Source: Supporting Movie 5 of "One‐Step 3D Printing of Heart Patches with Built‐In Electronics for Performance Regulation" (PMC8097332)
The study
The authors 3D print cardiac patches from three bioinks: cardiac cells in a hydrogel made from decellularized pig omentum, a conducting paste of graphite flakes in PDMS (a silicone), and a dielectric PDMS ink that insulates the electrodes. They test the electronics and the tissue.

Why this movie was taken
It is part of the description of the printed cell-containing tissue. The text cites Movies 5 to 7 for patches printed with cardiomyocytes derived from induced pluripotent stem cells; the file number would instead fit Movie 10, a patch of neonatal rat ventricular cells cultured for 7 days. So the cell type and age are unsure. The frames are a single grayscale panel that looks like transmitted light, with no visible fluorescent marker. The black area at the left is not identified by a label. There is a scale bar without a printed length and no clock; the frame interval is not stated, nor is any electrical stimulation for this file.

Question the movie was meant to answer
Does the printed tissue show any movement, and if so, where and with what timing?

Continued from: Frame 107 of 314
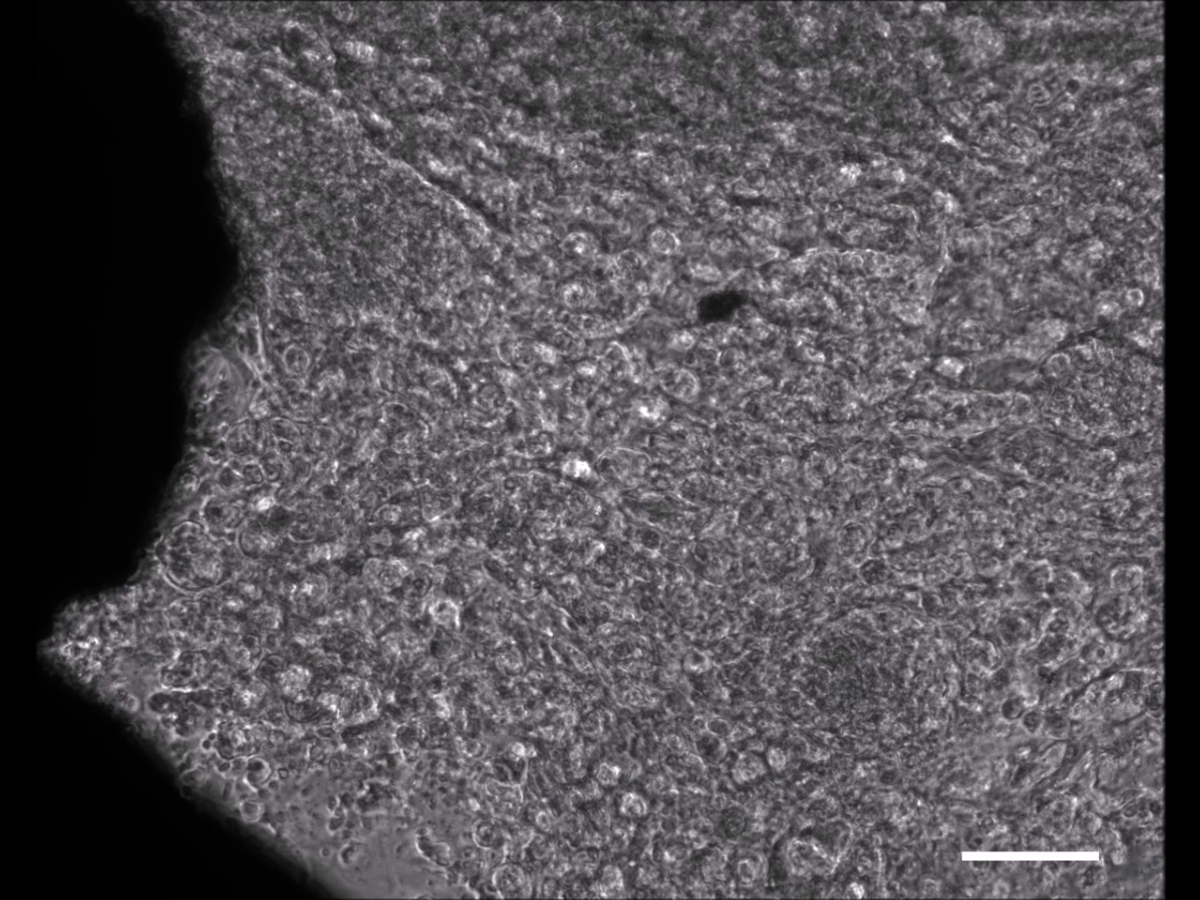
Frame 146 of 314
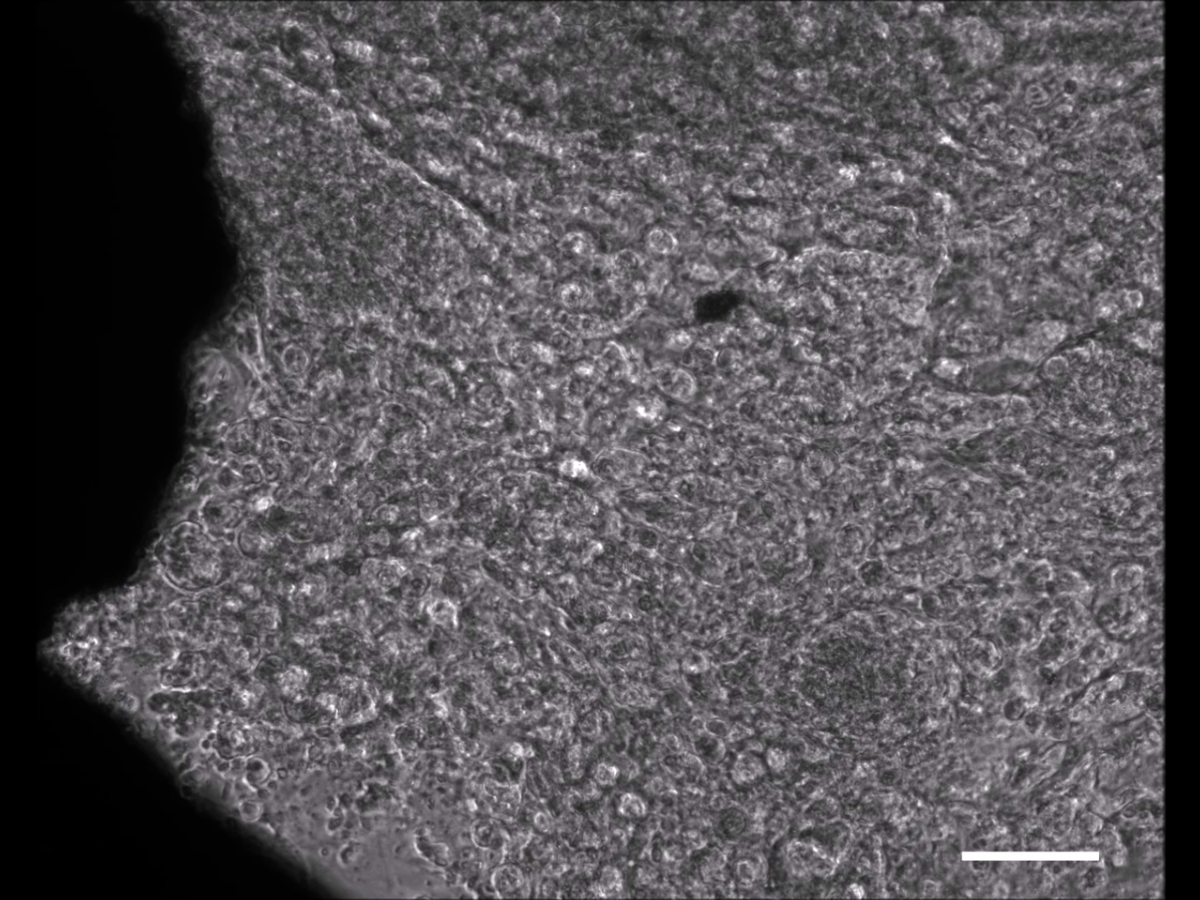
The third beat runs its course without a contraction of the wedge. The tissue beyond the opaque body goes on shrinking until about frame 117, to about 4.5% below its resting area, then re-expands by about frame 125. The opaque body, the brightest rounded cell and their neighbours are drawn further away from the black region and then return by about a fifth of a cell's width to their resting position, with no overshoot beyond it. The wedge is stretched by a little over 1% and springs back without ever falling below its resting area.

This beat resembles the one that opened the movie and differs from the second, where the wedge contracted and carried the centre past rest. Here the return is plain recoil. The wedge therefore skipped this activation, perhaps because its cells were still refractory, because the impulse failed to reach them, or because they follow a slower rhythm of their own. The tissue is quiet to the end of the interval, and both sites are at rest.

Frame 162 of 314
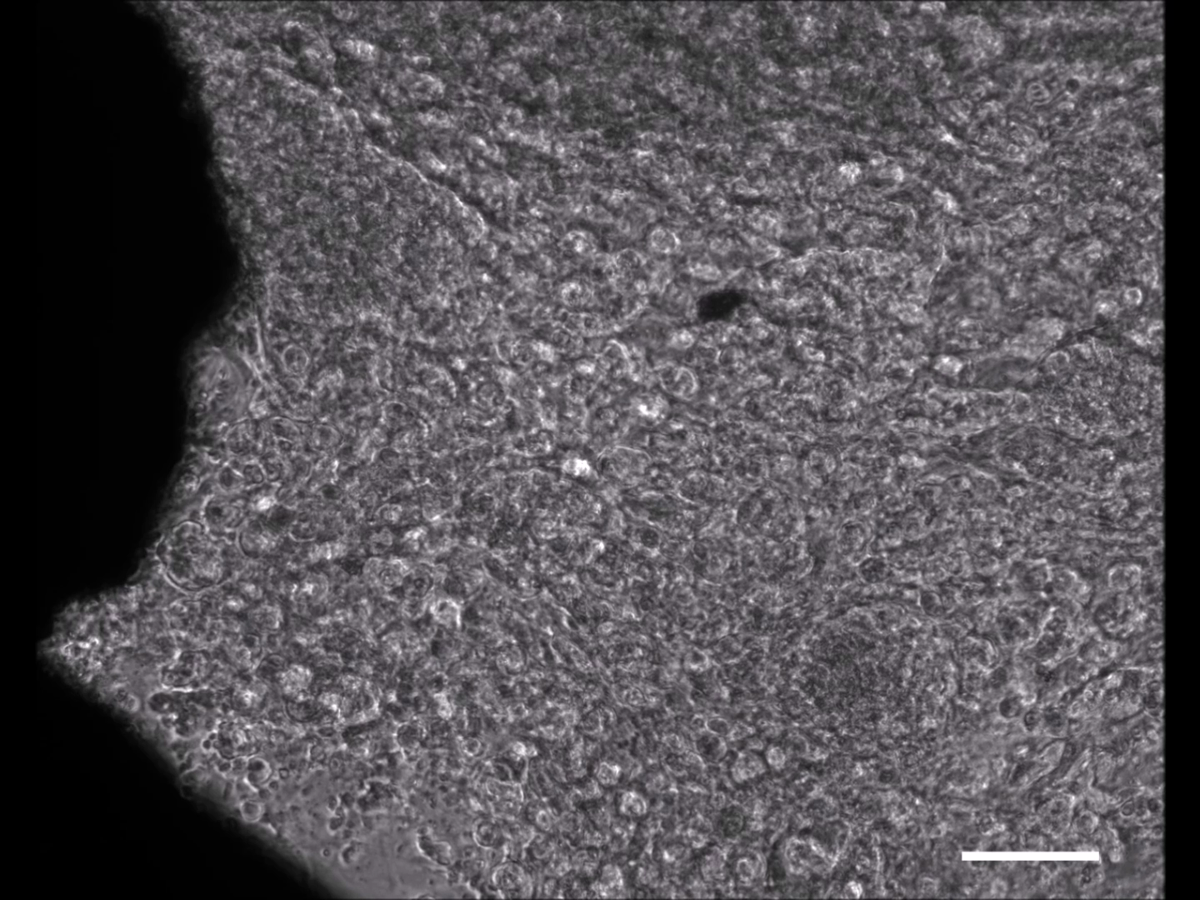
The tissue starts a fourth beat, and this time the wedge joins in. From about frame 154 the tissue beyond the opaque body and the far lower tissue shrink, and by frame 159 the central cells have been pulled away from the black region by roughly an eighth of a cell's width. A round cell in the lower tissue moves nearly as far. The wedge is first stretched by about 0.8%, then from about frame 160 it shrinks past its resting area, and the centre begins to turn sideways toward the diagonal tissue edge.

The starts of the second, third and fourth beats give two intervals of about 50 frames, which points to one regular trigger for the first site, either a pacemaking group or outside pacing. The wedge followed that site in the second beat, by about seven frames, failed in the third, and follows again now by a similar delay. That locked delay suggests that the wedge is driven by the first site, electrically or perhaps by stretch, but responds to only some activations. Within the first site the onset looks shared to within a frame or two.

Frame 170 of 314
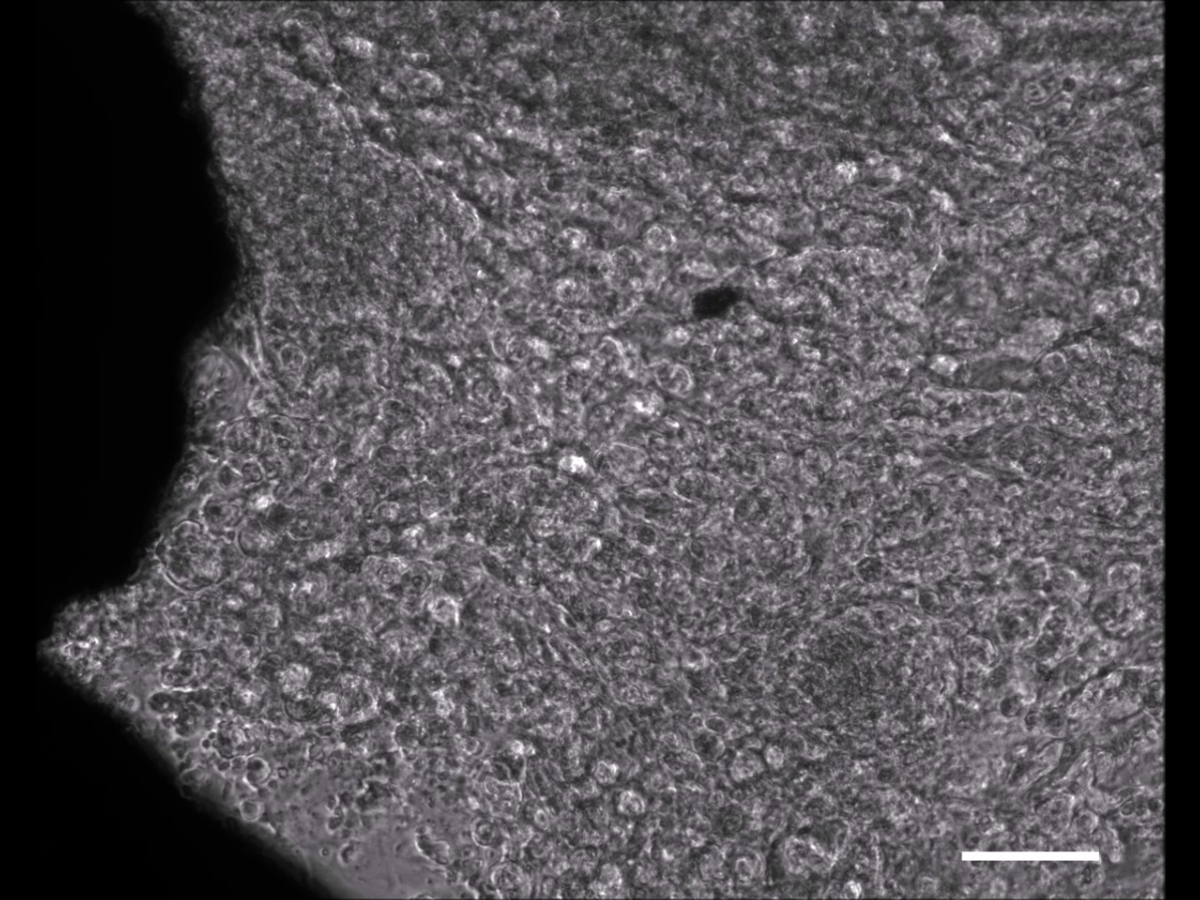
The wedge contracts strongly while the first site stays short. Between frames 162 and 170 the wedge beside the black region shrinks from about 1% to 3% below its resting area, and the opaque body, the brightest rounded cell and their neighbours are dragged continuously toward it, by roughly a fifth of a cell's width, inward and sideways. The tissue beyond the opaque body holds its contraction until about frame 169 and only then begins to lengthen, while the far lower tissue has already started to release. The diagonal tissue edge again loses continuity, as it did in the second beat.

Cells beyond the opaque body move about as much as the centre, those on the upper border and in the lower tissue about half as much. The tissue between the two sites is thus pulled from both ends for a few frames, so this inward move is mainly a second contraction and not recoil. The repeat of the second beat's sequence makes a local group of working cardiomyocytes in the wedge the likeliest cause.

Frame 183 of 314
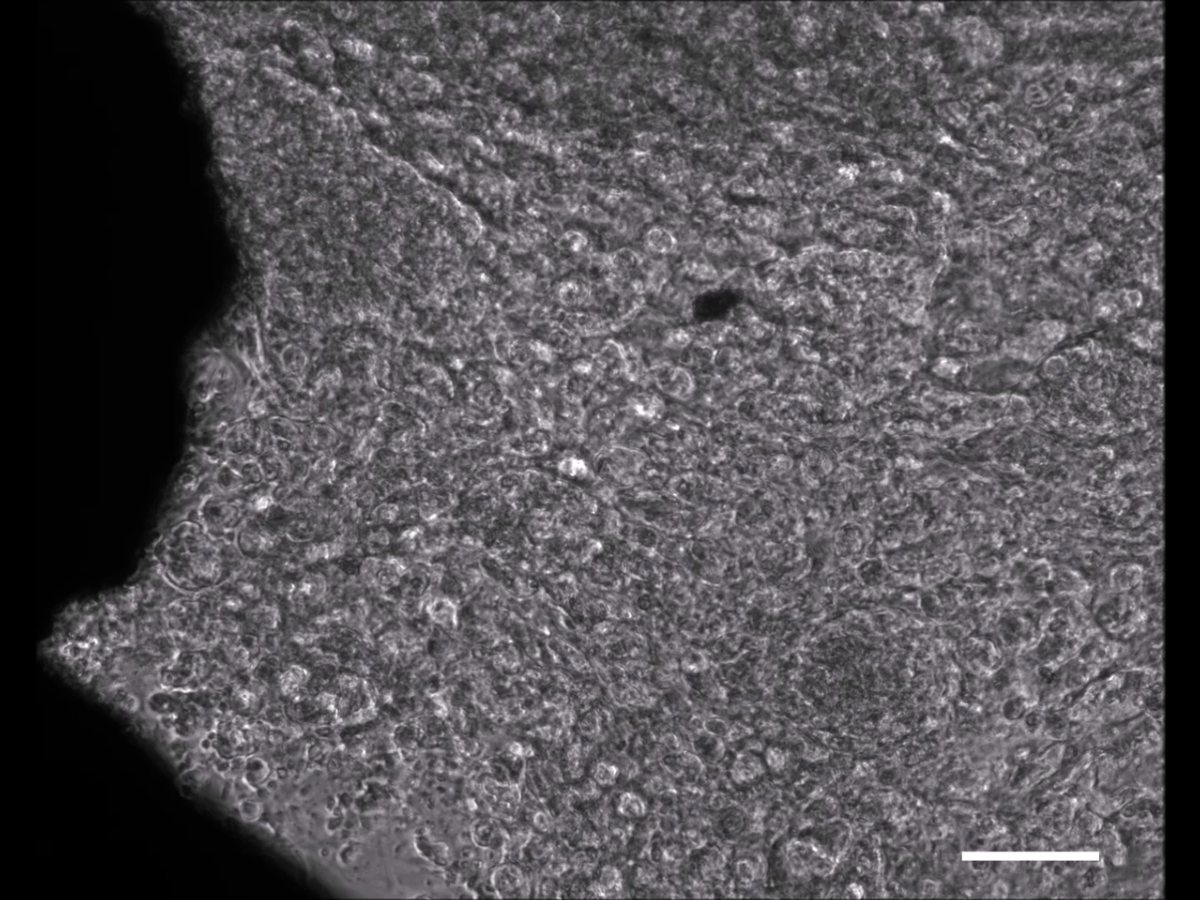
The first site lets go, then the wedge peaks and lets go in turn, as in the second beat. The tissue beyond the opaque body recovers its area by about frame 176, and the centre is drawn a little further inward until about frame 177, when the wedge is almost 4% smaller than at rest. From about frame 180 the wedge re-expands, and by frame 183 the opaque body, the brightest rounded cell and their neighbours have moved back by roughly a seventh of a cell's width, outward and toward the lower tissue. The diagonal tissue edge sharpens as the wedge lengthens.

The return coincides with lengthening of the wedge and not with any change beyond the opaque body, so it is probably relaxation of the wedge's cardiomyocytes, helped by elastic gel. Upper border cells return as well, by about two thirds as much as the centre; the lower border moves less. Contraction and relaxation of the wedge both come later than those of the first site, so the late activation seen at the onset persists through the whole beat.

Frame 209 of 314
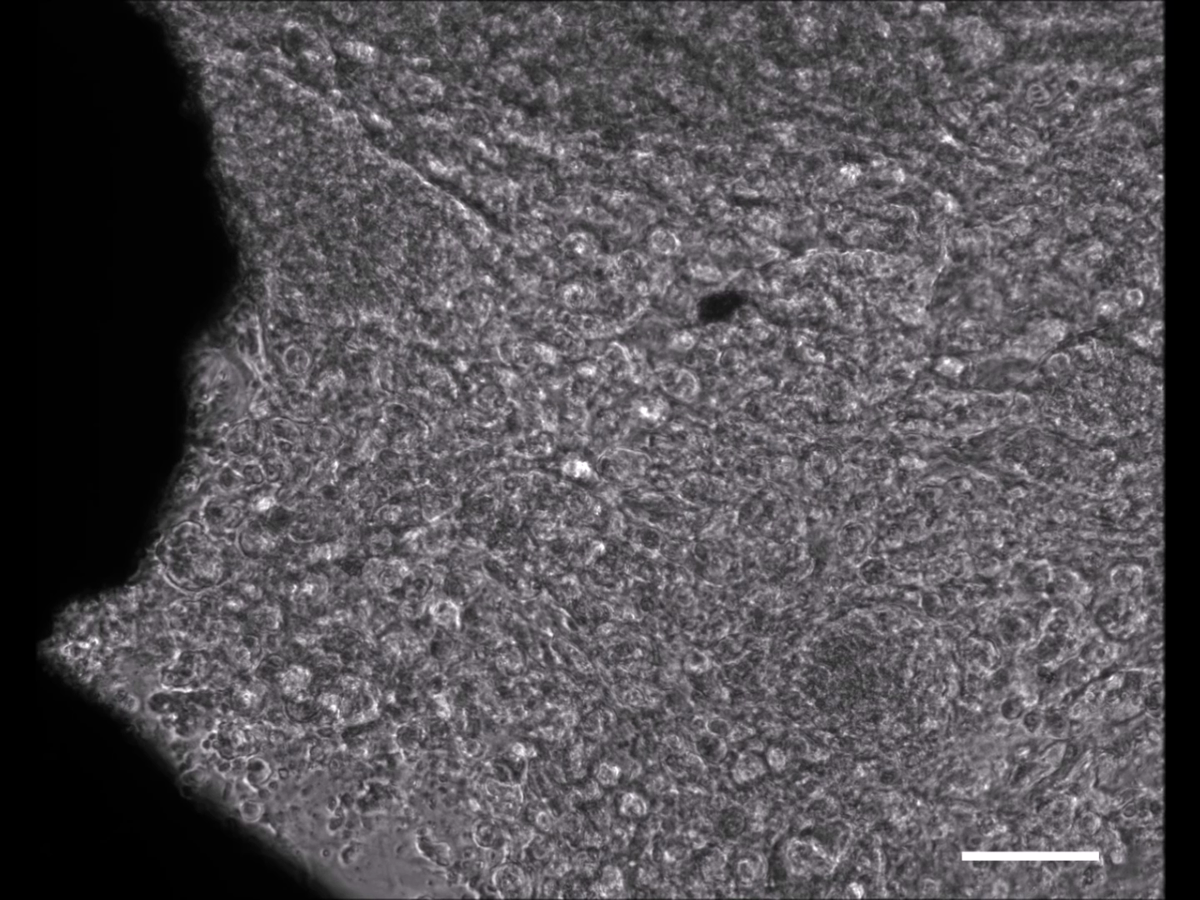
The tissue completes its fourth beat, rests briefly, and starts a fifth on schedule. The wedge finishes re-expanding and the central cells settle by about frame 188, after which both sites stay at rest until about frame 204. By frame 209 the tissue beyond the opaque body and the far lower tissue have shrunk by about 2%, and the opaque body, the brightest rounded cell and their neighbours have been pulled away from the black region by roughly a ninth of a cell's width. Cells beyond the opaque body move about as much and border cells less than half as much, so the wedge is passively stretched.

The first site has now started four times at intervals of about 50 frames, which strengthens the case for one regular trigger, pacemaking cells or outside pacing. Rest was short in the fourth beat, about a third of the cycle, because the wedge's late contraction prolonged the movement; in the third beat, when the wedge stayed silent, rest lasted about half of it.

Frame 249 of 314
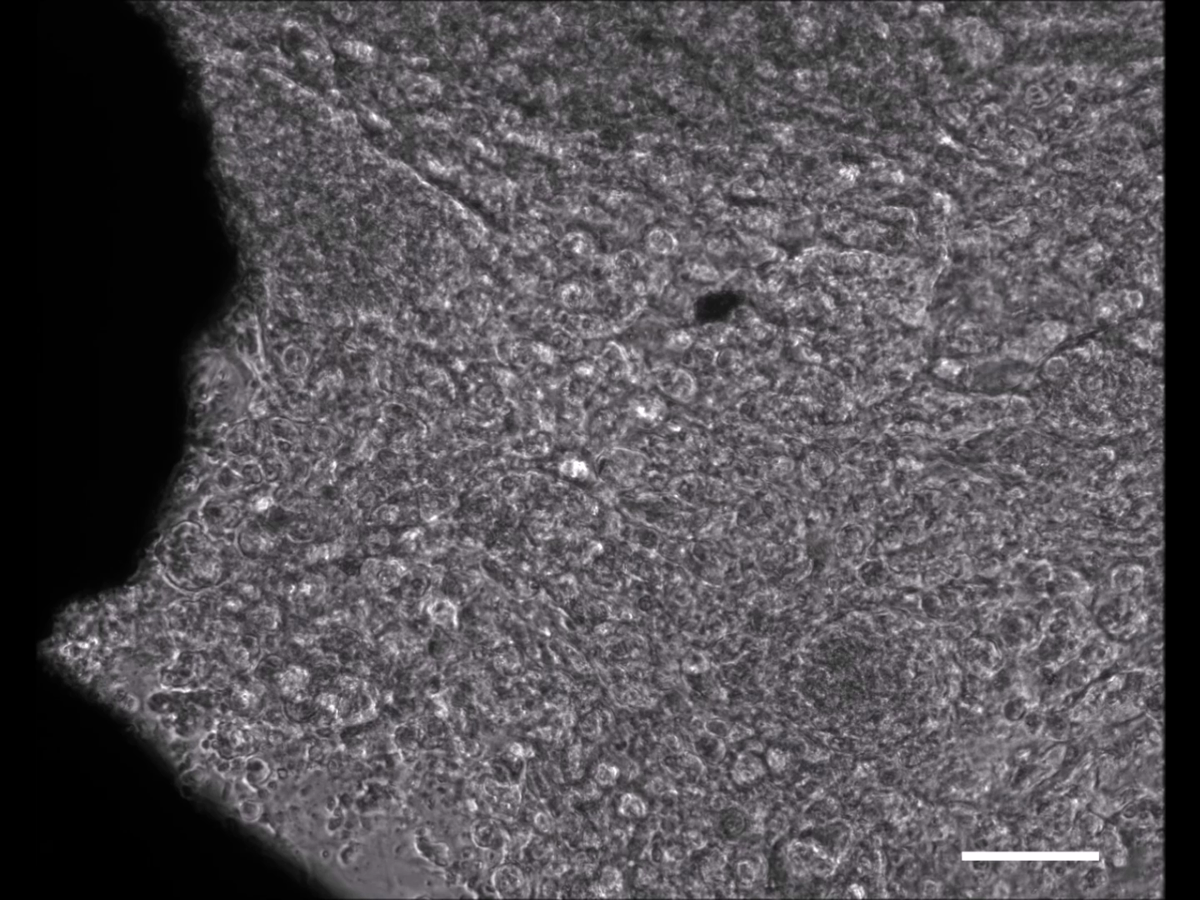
The fifth beat passes without a contraction of the wedge, like the third. The tissue beyond the opaque body shrinks until about frame 219, to about 4.4% below its resting area, and recovers by about frame 226. The opaque body, the brightest rounded cell and nearby round cells are pulled outward until about frame 217, then return by roughly a fifth of a cell's width to rest, without passing it. The wedge is stretched by a little over 1% and returns without shrinking below its resting area. The tissue then stays nearly still through frame 249.

There is no sideways return because the centre was never dragged toward the wedge. The wedge has now contracted in the second and fourth beats and been silent in the first, third and fifth, so it responds to every other activation. In cardiac tissue generally, such two-to-one behaviour arises where cells recover too slowly or are too weakly coupled to follow each impulse. A slower pacemaker locked to half the rate would look the same.

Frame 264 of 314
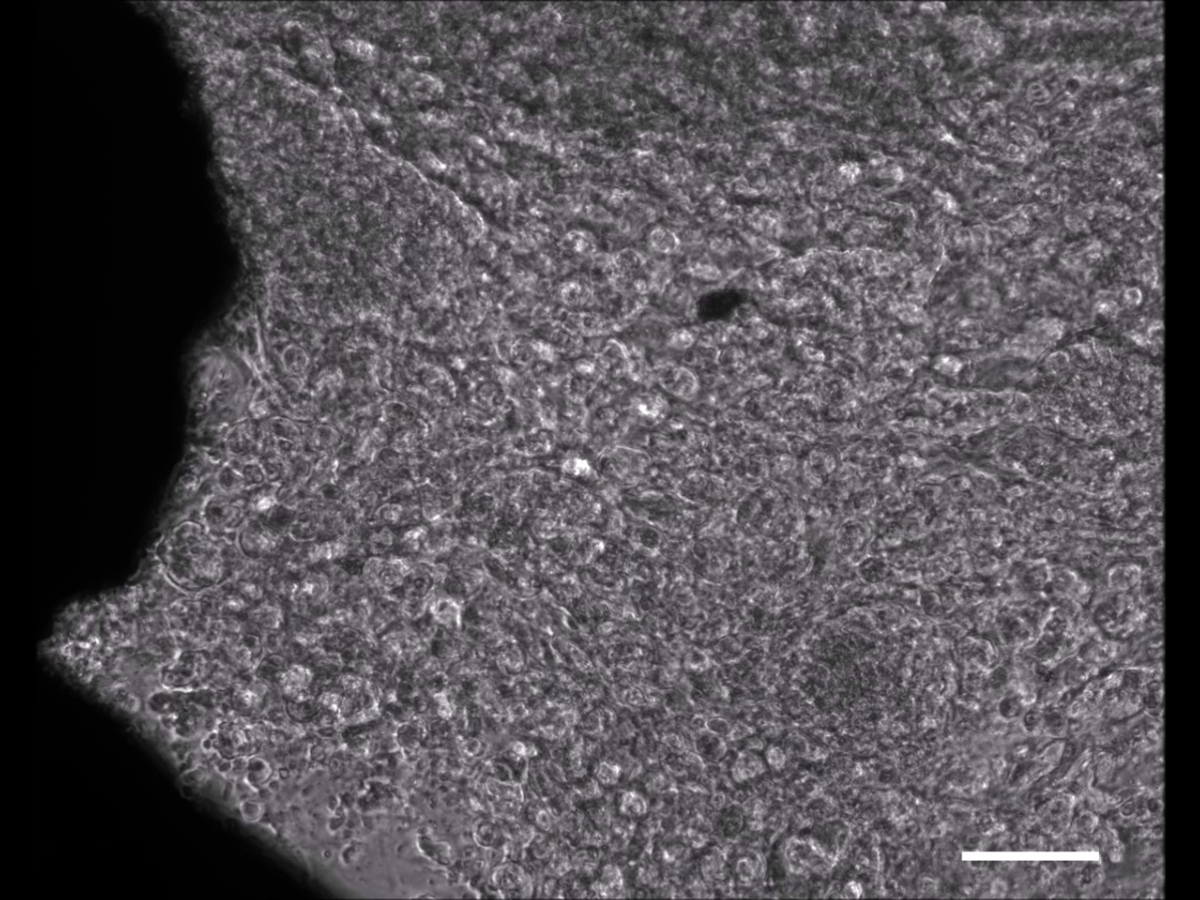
The tissue starts its sixth beat on schedule, and the wedge contracts again. From about frame 255 the tissue beyond the opaque body and the far lower tissue shrink, and by frame 259 the opaque body, the brightest rounded cell and nearby round cells have been pulled away from the black region by roughly an eighth of a cell's width. Round cells in the lower tissue move almost as far. The wedge is stretched by about 0.7% until frames 258–259, then turns and by frame 264 is about 1.4% smaller than at rest, so the centre is already swinging sideways and back.

The intervals between starts remain about 50 frames, so one regular trigger, spontaneous or paced, remains the best explanation for the first site. The wedge again follows it by about six or seven frames, after missing the previous beat, which keeps to the pattern of answering every other activation. Stretch alone does not predict this, because the wedge was stretched at least as much in the beats it missed; some recovery process or a failing connection is more likely to decide.

